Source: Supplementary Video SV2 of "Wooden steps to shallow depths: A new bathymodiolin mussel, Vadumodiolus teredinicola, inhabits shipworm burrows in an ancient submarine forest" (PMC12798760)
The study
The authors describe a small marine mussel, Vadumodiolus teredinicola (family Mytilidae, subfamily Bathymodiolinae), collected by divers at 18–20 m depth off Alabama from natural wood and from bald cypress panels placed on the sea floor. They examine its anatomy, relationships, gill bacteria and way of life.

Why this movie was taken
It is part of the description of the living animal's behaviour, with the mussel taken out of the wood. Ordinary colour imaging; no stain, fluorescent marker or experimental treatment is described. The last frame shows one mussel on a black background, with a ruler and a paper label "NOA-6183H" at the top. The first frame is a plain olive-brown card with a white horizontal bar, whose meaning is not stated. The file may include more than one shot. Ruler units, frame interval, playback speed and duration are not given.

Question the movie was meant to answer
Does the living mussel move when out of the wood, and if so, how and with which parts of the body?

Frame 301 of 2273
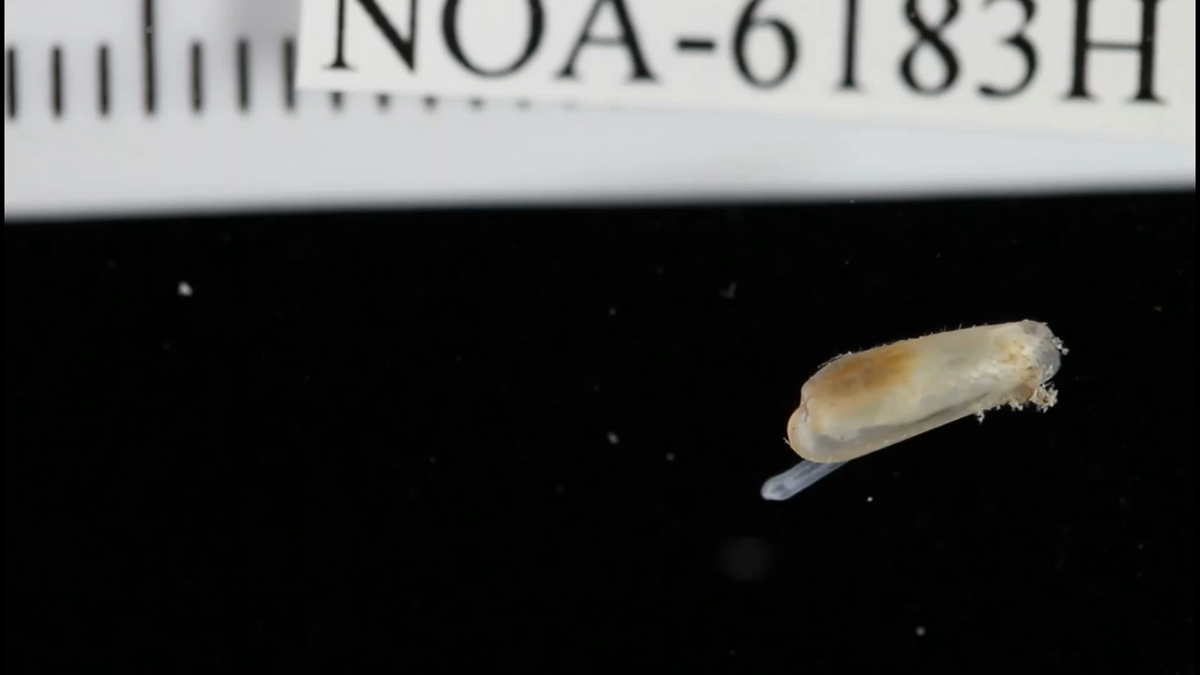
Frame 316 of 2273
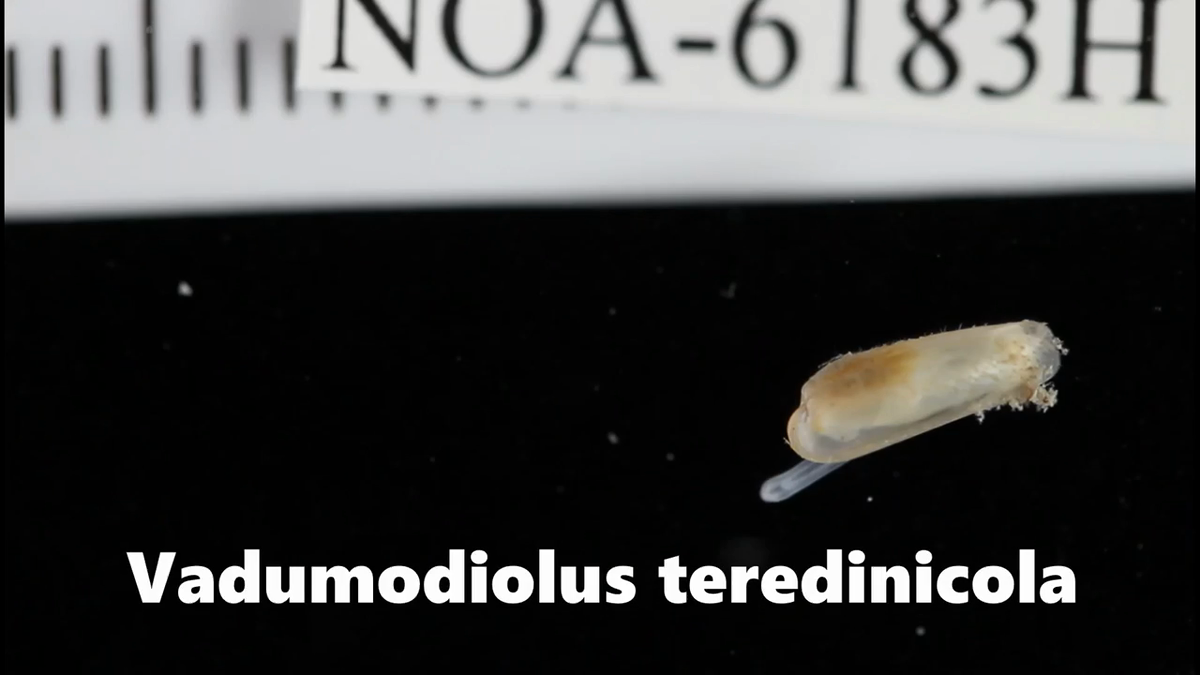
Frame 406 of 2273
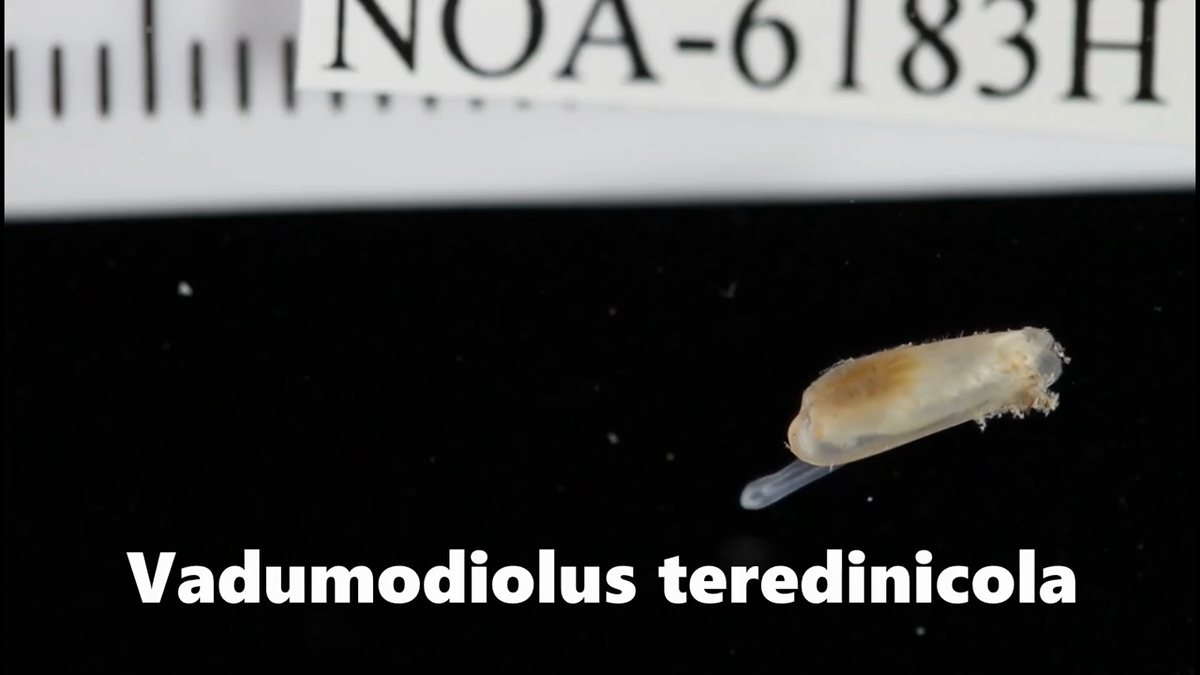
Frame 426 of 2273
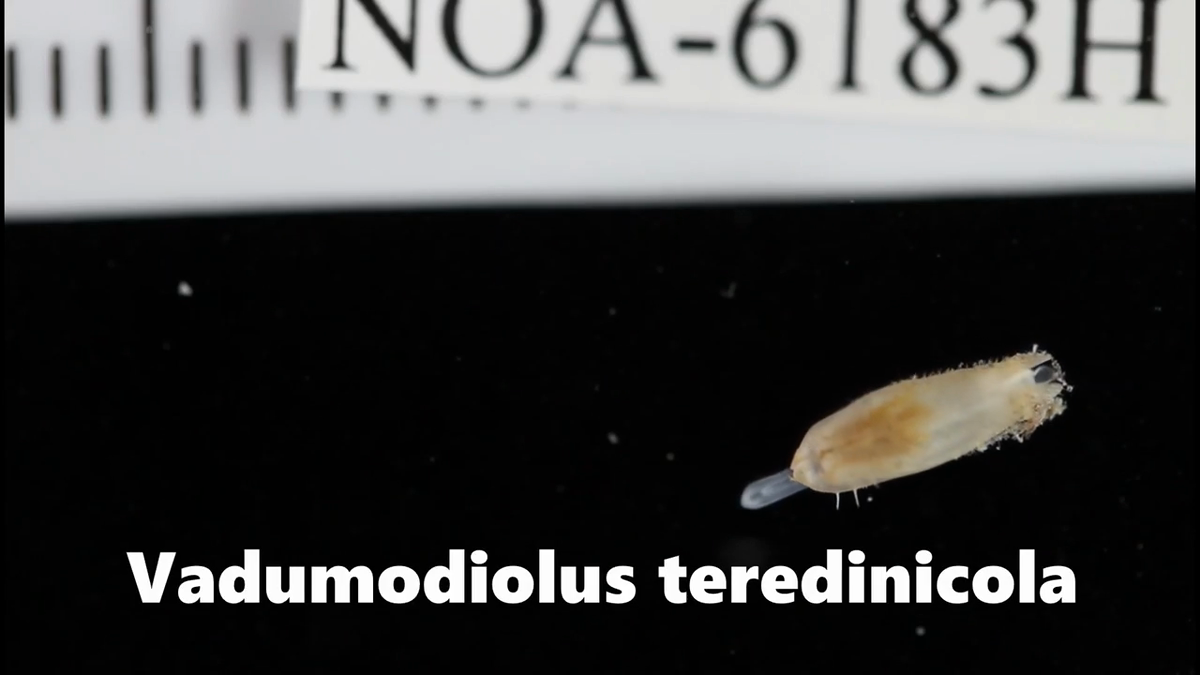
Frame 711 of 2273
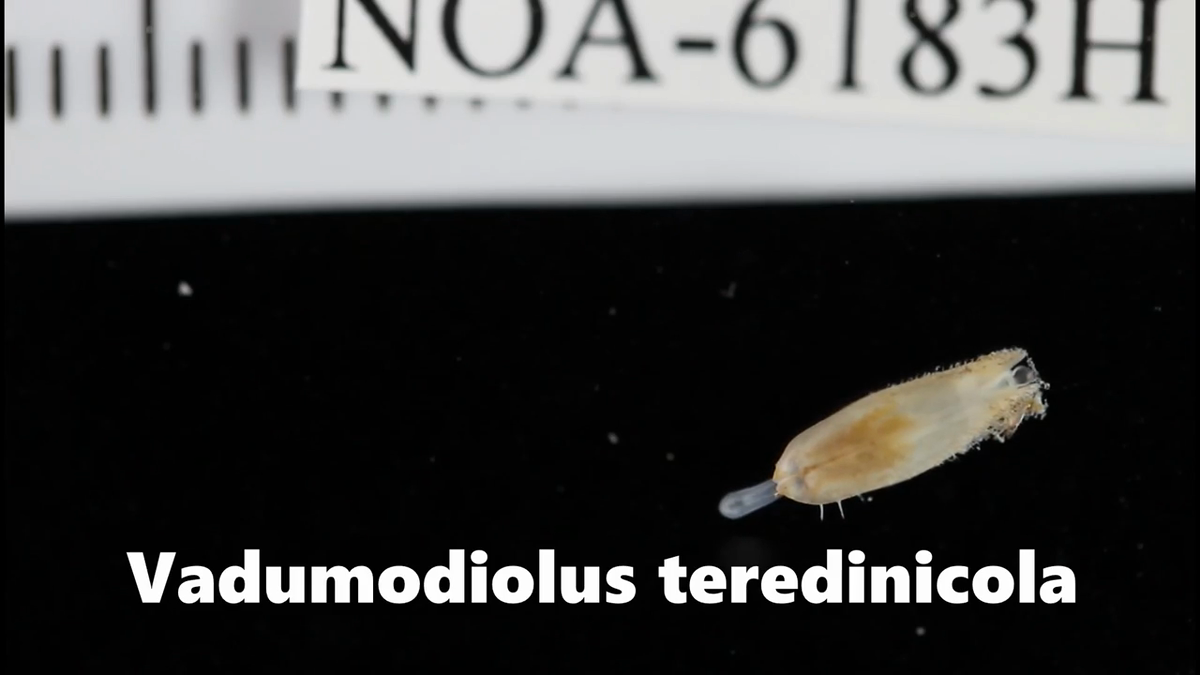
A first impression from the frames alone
A byssate-type mussel crawls readily by reaching, holding and hauling with its foot. Seen: the foot is already out in the first live frame. Repeated cycles of foot extension, a fixed tip and shell advance carry the anterior end forward by somewhat less than one shell length. Established: many mytilids can crawl when small but usually moor with byssus, and crawling is often stressed for juveniles. Inference: ready locomotion may let this species enter, leave or change burrows as wood decays. The animal's life stage and the elapsed time are not given here.

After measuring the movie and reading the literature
Burrow-dwelling mussel crawls by foot, as authors state
One small mussel taken out of wood crawls by stretching out its foot, gripping with the tip and hauling its shell along, as its discoverers already wrote; the film adds only that its first two pulls slipped back, for a reason that is not shown.

Vadumodiolus teredinicola lives inside empty shipworm burrows. The movie asks whether it can move outside them; this one animal can. The foot reaches forward, the tip stays put and the shell is hauled towards it. In five of six hauls the tip shifted by 8% of the shell's advance or less, counting the fifth only while the tip was visible; the sixth, of 8.5 px, is too small to be convincing because the tip crept 2.5 px. The background did not move and no cut creates the motion. The front end travelled 239 px, 0.86 shell length; after the initial roll upright the shell centre moved 0.65 length. The observation is confirmed. Grip and muscle contraction are inferred, not seen.

It is not new. The paper cites this video for the same cycle and adds climbing on glass; the supplement's caption repeats it.

The first reader's interpretation is only partly right. Repeated use of the foot is supported. 'Byssate-type' does not fit the description: a byssal groove exists, but no threads were seen and none held animals in burrows. Entering, leaving or changing burrows is opposed for larger animals, which are trapped by growth. The authors propose movement along one burrow. A single animal on a flat dish tests neither idea.

Two details go beyond the text. After two of five hauls, the first two, the shell slipped back by 19 and 22 px, to rest positions agreeing within about 0.2 px; the three later intervals showed no such loss. A faint strand trails from the rear and is later left on the dish. Perhaps the rear was stuck and came free at about the third haul. Evidence is mixed: strand specks stay behind in the third haul, as that account needs, but in the first two they seem to travel with the shell instead of stretching, and no far anchor was found. The foot pushing the shell back, or spines catching, are live alternatives. Second, the furthest visible reach is 0.41 shell length, so the paper's 'at least one body length' is neither shown nor refuted here.

Limits: one handled animal, no time base, rough scale, unknown maturity, no other behavioural movie. My first tip track was clipped late in the movie and has been replaced. Searches of open papers found no closer account in bathymodiolines; older work on mussel crawling may lie outside that collection. A useful test: timed films of several animals on wood and in opened burrows, with the rear strand cut or left.

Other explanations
1. Drift, flow or pushing by the experimenter (<2%): background still; advances coincide with a held tip.
2. Slip-back is the lengthening foot pushing the shell rearward (about 30%). For: shell goes back while the tip goes forward (541-601: shell -9.9, tip +4.6 px; 901-1001: -14.9, +6.4). Against: later extensions of 35-39 px gave no comparable slip, and the rest position is the same twice.
3. Shell rocking on stuck spines or rear debris, no strand (about 25%): not separable from the strand reading; spines and hairs do occur at the rear (Fig. 3).
4. Leaving or changing burrows (the reader's inference): opposed by the paper; most are too large to exit and enter as larvae or plantigrades.
5. Only juveniles, or a handling response: not tested. About 6 mm lies inside the type series of 3.45-10.75 mm, but size is rough and maturity unknown.

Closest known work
PMC12798760 (source, opened): same movie, same mechanism. Left as new: step measurements and two slip-backs in one animal.
PMC11598145 (opened by keyword): juvenile mussels moved 0.26-0.86 cm on average on glass plates; young mytilids relocate, but they are byssate and no foot cycle was tracked in the passages read.
PMC3722101 (Idas iwaotakii, opened by keyword): no crawling in the passages returned.
PMC3713335 (Waldo arthuri, abstract only): an unrelated small clam seen crawling between urchin spines.

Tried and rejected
Camera drift and splices: none. First tip tracker: clipped at the crop edge from about frame 2010; replaced in a check. Tip still lost at about 1885-1965, when the foot is withdrawn. Simple stretching-strand account of the early slip-back: weakened, since near specks seem to move with the shell in hauls 1-2. Second movie as control: microCT only. Scale rough, speed impossible.

